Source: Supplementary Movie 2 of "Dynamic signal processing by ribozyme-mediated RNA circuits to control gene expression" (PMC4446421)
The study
The authors design synthetic RNA molecules ("regazymes") that fuse a self-cleaving ribozyme sensor to a riboregulator, and test in living Escherichia coli whether a small molecule or a small RNA can control a reporter gene through them.

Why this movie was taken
It is part of the single-cell tests of the small-RNA-sensing design. The label gives strain MG1655Z1 carrying breakHHRzRAJ12. The inducer anhydrotetracycline (aTc) controls expression of the small RNA meant to be sensed; the reporter is superfolder GFP with a degradation tag, so grey-level brightness of a cell reports its current GFP. One panel shows a microfluidic chamber holding a single layer of growing, dividing cells while the medium is changed. The text "aTc ON" at top left presumably marks when aTc is supplied (100 ng/ml in the paper); IPTG (1 mM) is stated to be constant in the corresponding figure. 197 frames; frame interval and scale bar are not given.

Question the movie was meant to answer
How does the fluorescence of individual cells behave over time as aTc is supplied or not, and do cells differ from one another?

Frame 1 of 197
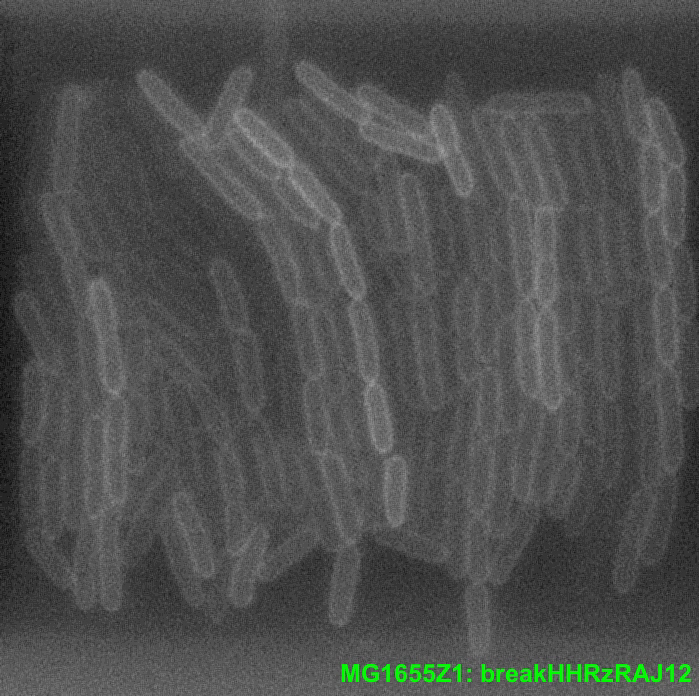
These are *E. coli* growing as a single layer, each cell carrying an RNA circuit that acts on translation of a reporter. MG1655Z1 supplies the repressors LacI and TetR; constant IPTG relieves LacI, while aTc releases TetR so the small RNA can be made. By design, that small RNA pairs with the regazyme and lets its hammerhead ribozyme cut itself, freeing the RAJ12 riboregulator. The freed RNA should then open the blocked ribosome-binding site on the superfolder GFP mRNA. The degradation tag, together with dilution by growth, removes old GFP, so brightness can fall as well as rise. Changing aTc tests whether this chain switches reversibly, and how uniformly, in single cells.

The circuit cannot safely be called off here, although no "aTc ON" label is shown. The cells stand out clearly, and the medium along both openings glows, as it could if it already carried aTc; tetracycline is itself fluorescent [PMC4366164]. The cells' outlines are brighter than their interiors, unlike a cytoplasm filled with GFP, so part of their signal may be aTc bound in the envelope, autofluorescence or an optical edge effect. Cells already differ: a few end-to-end files far outshine their neighbours, and since such files probably contain sisters, they may share inherited GFP or a similar physiological state. The packed rods, many aligned pole to pole, fit a population that has been growing and dividing here.

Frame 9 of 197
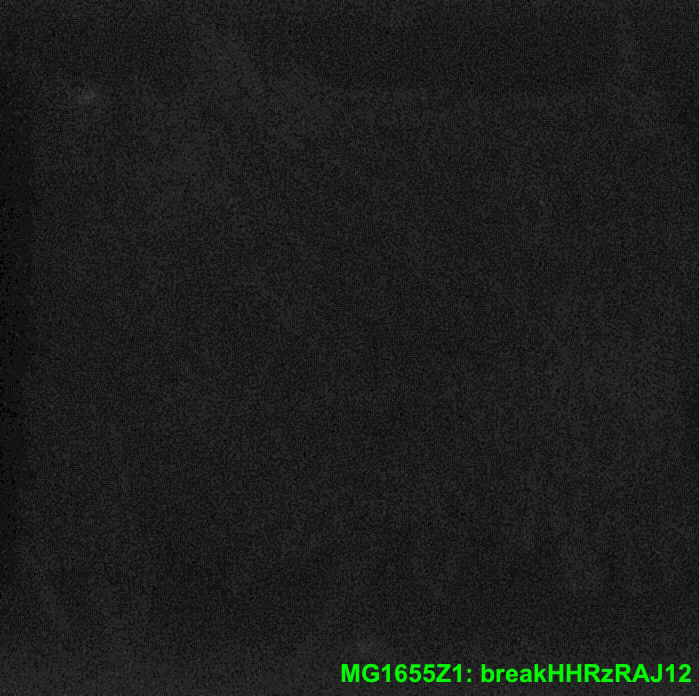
The cells have probably just lost aTc and are shutting down from a brighter state, because the medium and the cells go dark in order. The medium along both openings darkens first, in one frame, while the cells still show sharp, bright outlines; sharp cells against dark medium argue against a simple loss of focus or light. The outlines then vanish and filled, diffuse rods remain, and these sink into noise over two or three more frames. TetR should now be rebinding, leaving most regazyme uncleaved and the reporter's ribosome-binding site closed.

Cell files are stretching by about a tenth per frame as the fading starts, roughly one doubling in six to seven frames, and their ends move toward the openings. The layer then loses about two thirds of its remaining excess signal per frame, far too much for growth dilution. Proteolysis of tagged GFP could be that quick: with the native *E. coli* tag, GFP half-lives of 6-14 minutes were measured elsewhere [PMC9097571]. aTc leaving the cells could also do it, and is a good candidate for the lost outlines. By the end any cell-to-cell differences are mostly below detection.

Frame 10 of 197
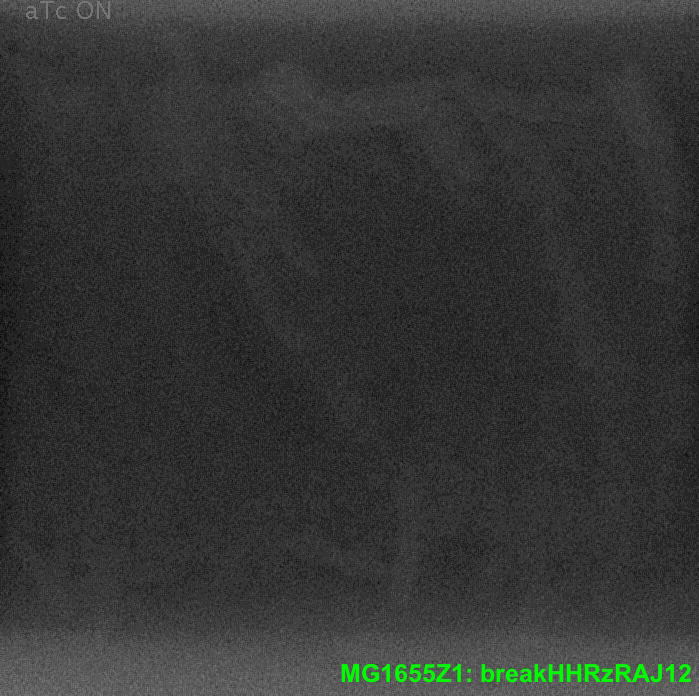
The cells have just been given aTc, judging by the "aTc ON" label, but the circuit's response can't yet be read from their brightness. aTc should now be crossing the envelope and pulling TetR off its promoter, so small RNA synthesis can begin. GFP must lag behind: the small RNA has to accumulate, pair with the regazyme and promote cleavage, and then the freed riboregulator must open the mRNA before the reporter is translated and its chromophore matures.

The rise in a single frame is therefore probably not induction. It is strongest in the medium along the two chamber openings, which returns to the glow it had when the movie began. Fluorescence of aTc itself, or of the new medium, explains that better than a chance change in exposure, and it suggests that the cells of the first frames were already in aTc. Faint, elongated streaks reappear in the chamber, but they are diffuse and lack the outlines seen earlier, so they could be weakly fluorescent cells or medium filling gaps between cells. Induction would instead appear as a continuing rise confined to cell bodies.

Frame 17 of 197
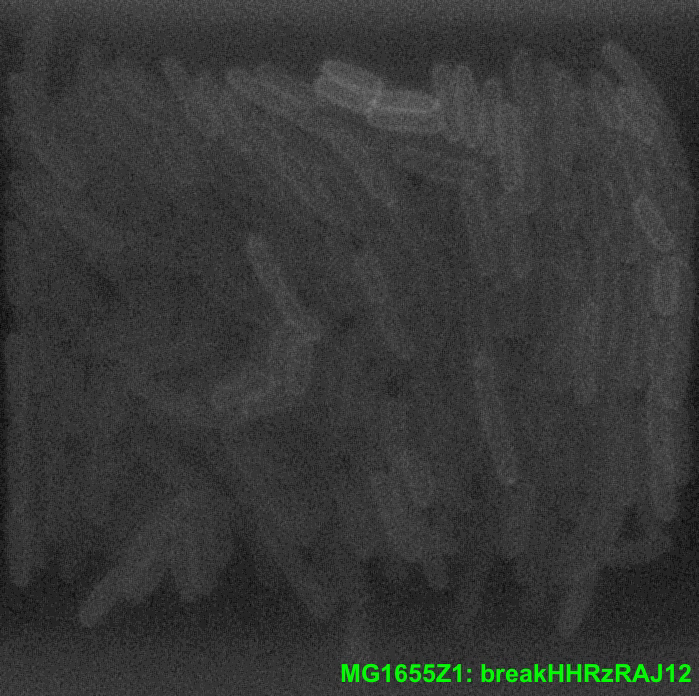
The cells brightened during this aTc pulse, unevenly, but only part of the rise can be reporter. The layer reached about four fifths of its final level by the second labelled frame and was flat by about the fifth. Some GFP translation is expected if small RNA drives regazyme cleavage. Yet much of the new signal sits in the outlines, which sharpen as it rises, so aTc binding in the envelope is a good alternative, and refocusing may add to it. Tetracycline fluoresces more strongly as it crosses bacterial membranes [PMC4366164].

Many cells stay faint, while end-to-end files and a group near one open edge are brighter. That group lies where a faint streak was seen earlier, so the streak was probably cells. Shared lineage could explain the similarity, through inherited RNA, plasmid levels or physiology. A bright file also slides toward the opposite opening, probably pushed by growth, and its brightest cell is no longer seen, likely expelled.

The aTc label has now gone, but the medium still keeps part of its glow, so aTc is only partly washed out. The cells have dimmed a little and keep their outlines, so shutdown cannot be read yet.

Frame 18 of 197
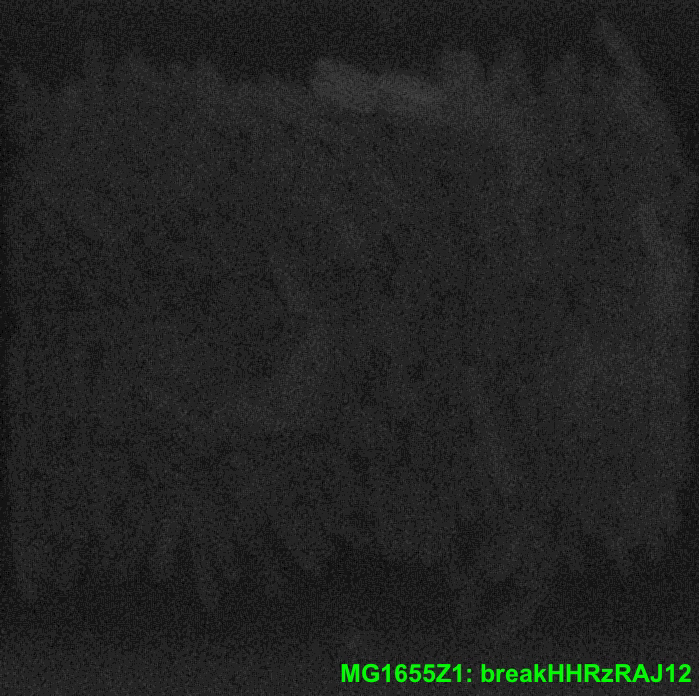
The medium has only now gone fully dark, so the cells have had no more than about one frame without aTc and the circuit can barely have begun to shut off. TetR should be rebinding, yet existing small RNA, freed riboregulator and GFP must still decay or be diluted by growth. Even so, nearly every cell loses most of its signal in one frame, and its bright outline with it, leaving evenly filled rods of about the same size.

The order repeats the earlier fade: medium first, outlines next, filled rods last. Loss of aTc from the envelope is therefore a likely cause of the outline loss, with a focus change still possible. It also weakens the case that the earlier rise was mostly new reporter.

The group at the chamber edge remains the brightest, now as filled rods, so its higher signal outlasts the outlines. This fits retained GFP in related cells, though autofluorescence and aTc inside the cells are not excluded. A file near one corner reaches slightly farther toward the opening, probably pushed by growth.

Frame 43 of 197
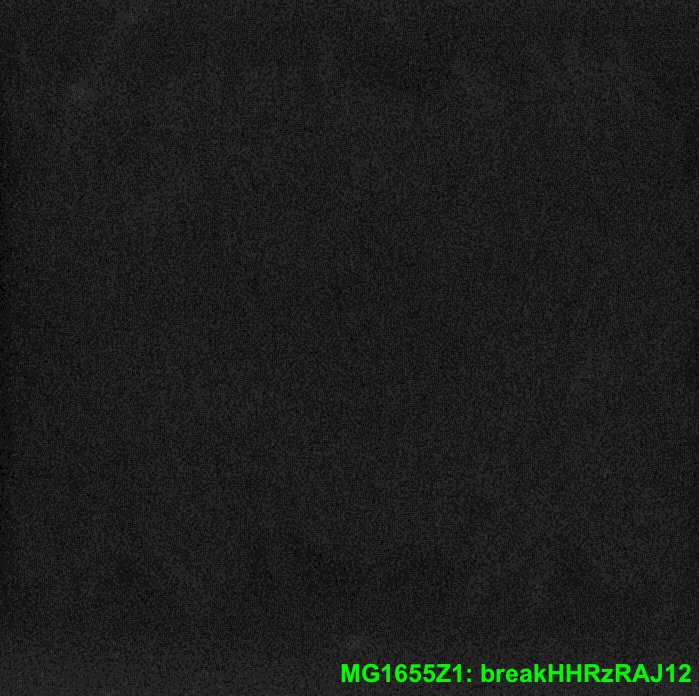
The circuit has probably returned to its off state, with GFP now too low to tell most cells from background. With aTc absent throughout, TetR should again block small RNA synthesis. As existing small RNA and freed riboregulator disappear, new GFP translation should stop, while tag-directed proteolysis and growth dilution remove what was made.

Almost all the fading is over within two or three frames and is followed by a long, flat baseline. It occurs in the cell layer, since the medium was already dark. This fits loss of tagged GFP, but aTc leaving the cells would have the same place and speed, so the fall alone does not measure the reporter; bleaching, defocus or a camera floor could contribute. The brighter group by the opening also vanishes early; its cells may have lost their signal or been pushed out, and these frames cannot tell which.

Faint rods still project at both openings and change arrangement, so cells remain and probably keep growing outward. Darkness here does not mean an empty chamber, but differences between cells are now largely undetectable.

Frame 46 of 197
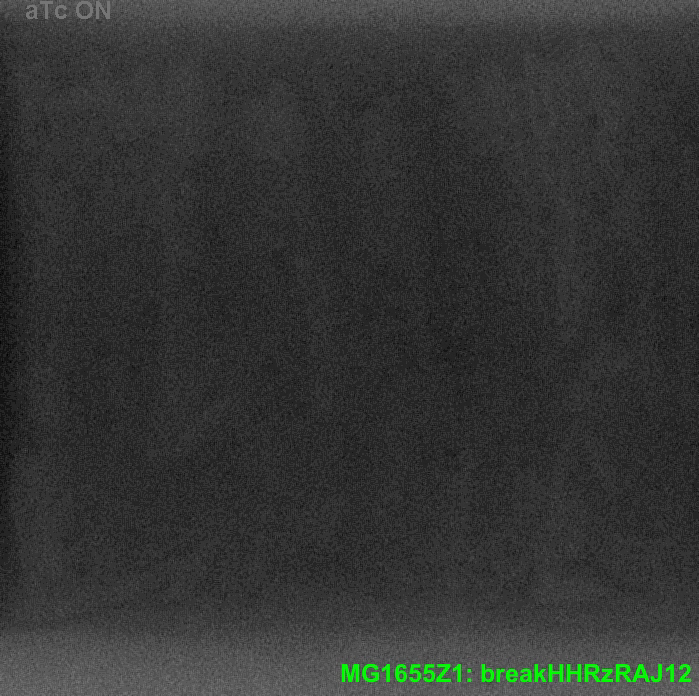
The cells have just met aTc for a second time after a long spell without it, so TetR should be coming off its promoter and small RNA synthesis restarting from what looked like a fully off state. The reporter cannot be read as induced yet. Until the label returned, the cell layer stayed near background, and the one-frame rise that follows is strongest in the medium along the two open edges, not in cell bodies.

The same bands appeared with the first aTc label and faded when it went, so this repeat makes fluorescent aTc medium more likely than a chance illumination change. The chamber is probably dimmer because it is shallower and filled with cells. Its faint streaks may be medium between files or weak cells.

Just before the switch, faint rods at one opening changed position and angle between frames, so cells were still present and moving, probably pushed out by growth.

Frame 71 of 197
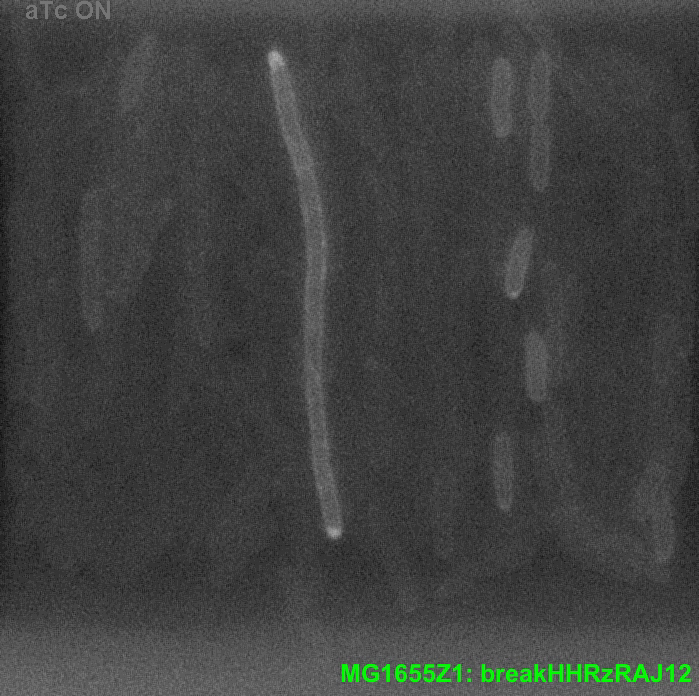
A few cells now become very bright in turn while most stay faint, so the response to sustained aTc is strongly uneven. Rods first reappear across the layer with bright outlines within two or three frames, as in the earlier pulse, which aTc in the envelope or refocusing could explain. Then one short cell in the file to one side brightens over some eight frames until it is the brightest in the chamber. In the next frame only a dim rod lies in its place, although its file-mates are still there. Its neighbour in the file then brightens for five frames and loses over half its signal across the next three, at first in place and with an unchanged outline. Other cells do not dim with them, so focus or illumination is an unlikely cause.

Such drops while aTc is present are too local for circuit shutdown and, in the first cell, very fast for proteolysis. Membrane failure with leakage is a reasonable guess. Neither cell lengthens while bright, so they may be growth-arrested cells retaining GFP, or damaged cells accumulating aTc.

One long filament starts to brighten later, while the medium stays nearly steady. It shows no clear constrictions, so division probably failed, perhaps through stress, and it lengthens by under one per cent per frame in the later part, so little is lost by dilution. Its bright poles may hold aggregated protein, or reflect focus. Near one opening a patch of cells is lost, then refilled by neighbours.

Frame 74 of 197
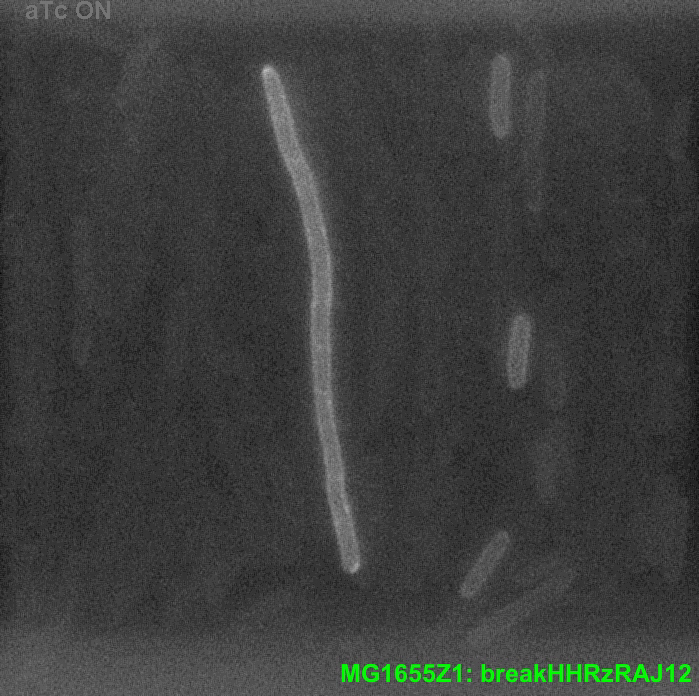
The filament is probably still accumulating signal under sustained aTc. Its excess over its surroundings rises by about two thirds in these three frames while the medium does not brighten. If this is reporter, translation and maturation of GFP outpace proteolysis and dilution in this cell; stronger aTc uptake by a stressed cell is an alternative, since its edges have become brighter than its core. It lengthens only by roughly a twentieth and shows no clear constriction, so growth dilutes GFP little. Its polar spots last two more frames and then weaken as the body brightens. That makes stable polar aggregates less likely, though focus could also have changed.

In the file beside it, one short cell brightens as it is carried across the middle of the chamber, and the cell at the end swings obliquely as it reaches the opening ahead. Neither lengthens noticeably, so growth of the faint cells packed around them probably supplies the push. These dim neighbours appear to be growing without strong induction. The formerly brightest cell of the file keeps fading and now blurs as well; it had already lost more than half of its signal before it blurred, so leaving the focal plane explains only the last part.

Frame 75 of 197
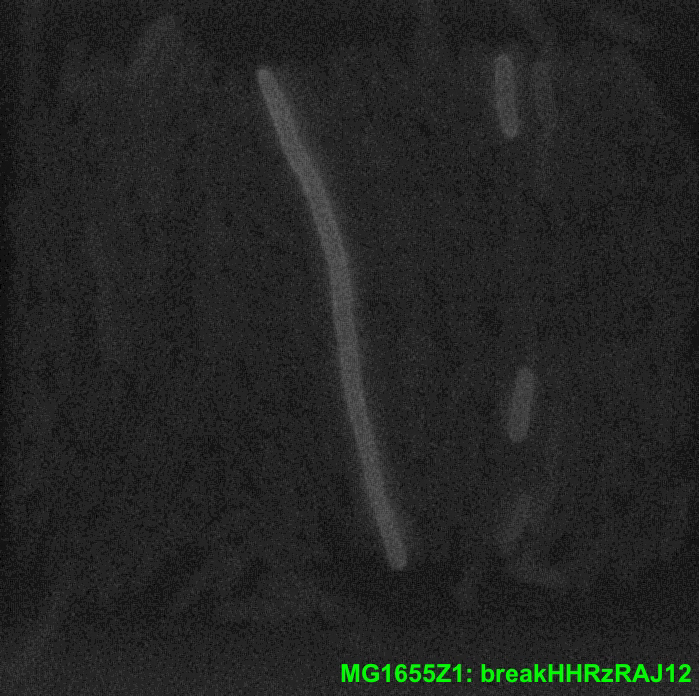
The cells have just lost aTc for the second time, so TetR should begin closing the small-RNA promoter again, but their sudden dimming is too fast to be the circuit's response alone. Existing small RNA and freed riboregulator should outlast the switch for a while. The medium bands nearly vanish with the label, again fitting fluorescent aTc medium. The filament loses about two fifths of its excess in the same frame, and its bright edges weaken more than its core, yet its width does not change. A large focus shift would have widened it, so loss of aTc held in the envelope is a good explanation for this first step. The filament still outshines every other cell, consistent with retained reporter in its body.

The filament barely lengthens but loses some of its bend as one end swings sideways, so neighbours probably pushed it. In the file beside it, the short cell moves toward the nearer opening at nearly constant length, while the cell near the opposite opening stays put. The widening gap suggests that faint, growing cells lie between them. The oblique cell has either shifted and faded or been replaced by another.

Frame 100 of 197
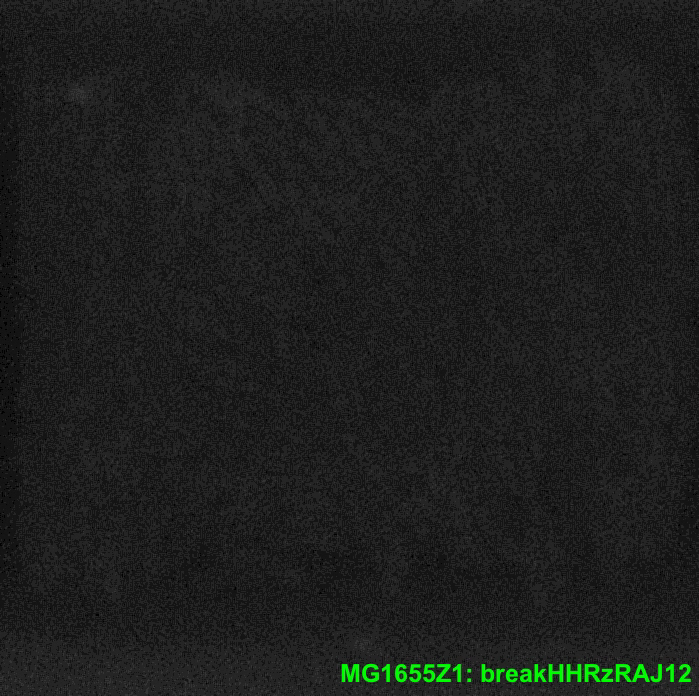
The circuit has probably shut off again after aTc removal. The filament keeps losing signal while still inside the chamber and at almost unchanged length, so growth dilution can explain little of it. The loss has two speeds: a quick fall over the first frame or two, then a slower fade over the next several. aTc leaving the cell may dominate the quick part. The slow part is the better candidate for proteolysis of tagged GFP as small RNA and freed riboregulator disappear, although bleaching may add to it.

The filament also slides lengthwise until one end passes through an opening, bends there, and is then no longer seen. It was therefore probably pushed out by growing neighbours, so its final disappearance is not a measure of GFP decay. A short cell by the opposite opening is more informative: it tilts, drifts slowly inward rather than out, and can be followed as it fades for about fifteen frames after aTc removal, which supports true signal loss. Its former file-mate nearer the filament's exit vanishes sooner, probably expelled.

Faint rods still shift at the openings, so the chamber remains occupied, but its cells can no longer be ranked by expression.

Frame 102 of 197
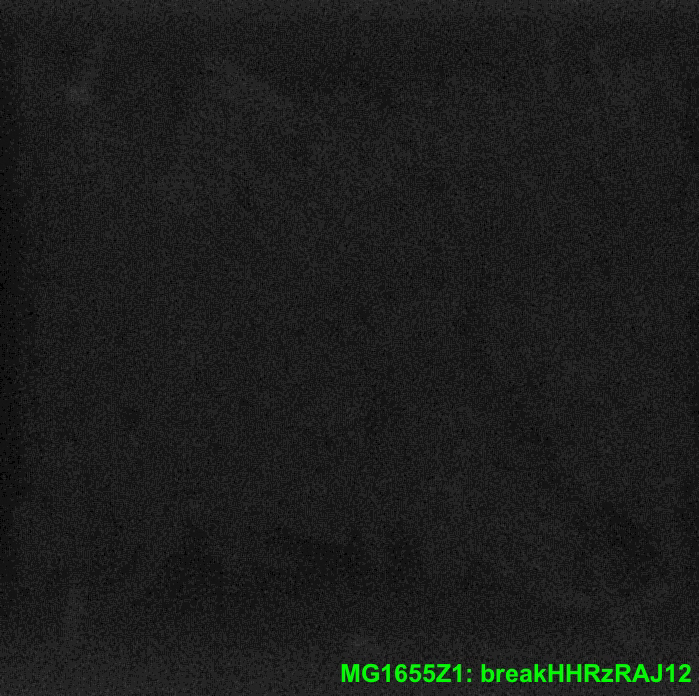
The circuit stays off: no cell rises clearly above the baseline and no aTc label is present, as expected if TetR holds the small RNA repressed and most regazyme remains uncleaved. A leaky circuit, or one that stayed latched on after the last pulse, would probably have kept some cells bright, although expression below the detection limit would be missed.

The cells themselves have not stopped moving. Very faint rods lie near both openings and differ in position or angle from one frame to the next; at one corner, an oblique rod is followed by a more upright one. They could be the same cell turning or a replacement, and growth in the packed layer is the probable push. Their weak signal could be autofluorescence or residual GFP, so it is not evidence of renewed expression.

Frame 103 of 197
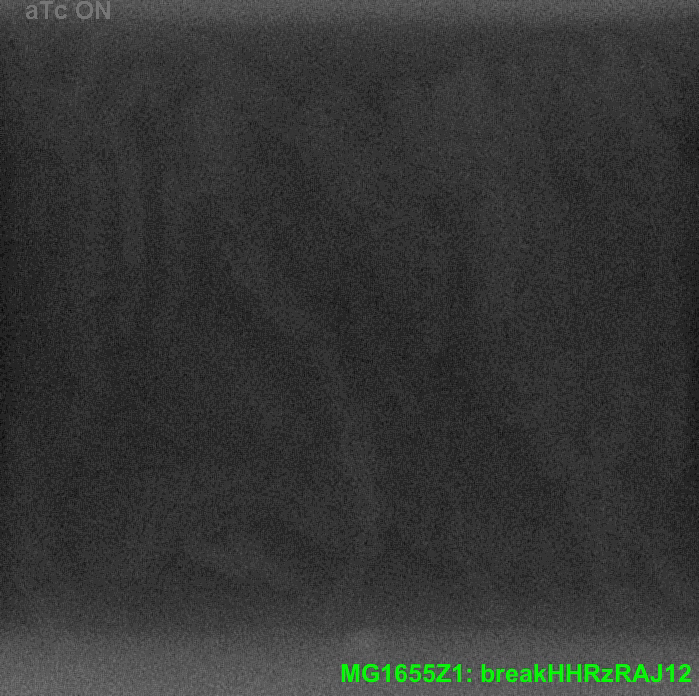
The cells are entering a third aTc exposure from an apparently off state, so TetR should be releasing the small-RNA promoter again, but the reporter has not visibly responded. As the label returns, the whole field brightens in one frame, most strongly in the medium along the two open edges. This third match with the label makes aTc-medium fluorescence the best explanation; synthesis and maturation of new GFP should take longer.

Within the chamber, long diffuse streaks become visible, including a curved one running toward an opening. They are probably files of weak cells or medium lit up between them, and without clear outlines they cannot be called induced cells.

The bright filament from the second pulse is no longer seen and was probably expelled, and the still brighter short cells of that pulse dimmed before it ended. This pulse can therefore test whether strong signals arise again among the remaining cells or whether those few, barely growing cells were exceptional. A sustained rise confined to cell bodies would be the evidence.

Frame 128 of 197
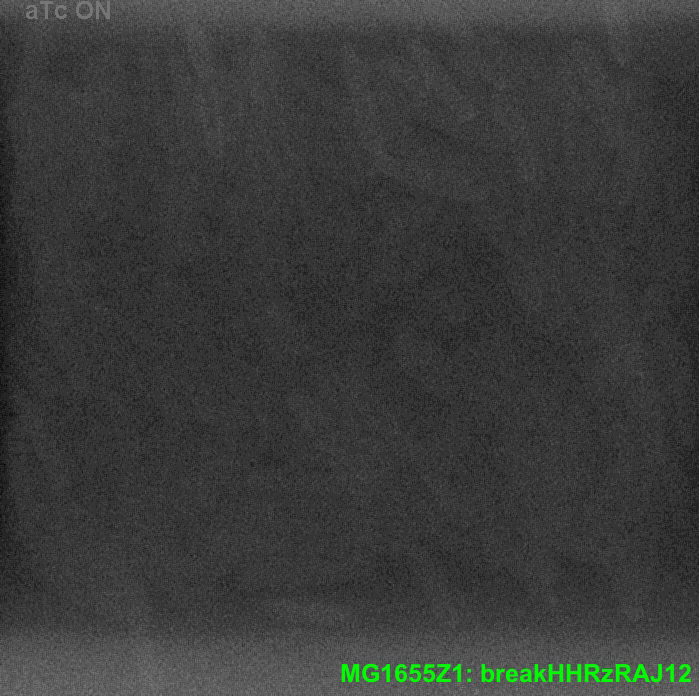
The cells respond to this third aTc exposure weakly and only for a time, with no strong responder like those of the second pulse. Most of the rise is there by the second labelled frame, and the rest takes about five more as outlines sharpen, peaking in several aligned files and a small cluster of adjacent rods, probably relatives. The quick part may be aTc entering the layer and its envelopes; the slower part is the better candidate for reporter. Signal then falls back slowly, although the label and the medium bands persist. TetR should therefore still be released, so this fall does not indicate circuit shutdown. Loss of cells, loss of focus (outlines soften as the signal fades) and bleaching could all contribute; a transient burst of expression is possible but unproven.

Part of the layer near one opening suddenly empties past mid-interval, and rods fill the gap again within about five frames, probably through growth and sliding of neighbours. That gap is darker than the packed cells although it should hold aTc medium, so the layer emits a signal of its own, from GFP, autofluorescence or bound aTc. By the end, differences between cells are barely resolvable, making uniform loss of reporter an unsafe reading.

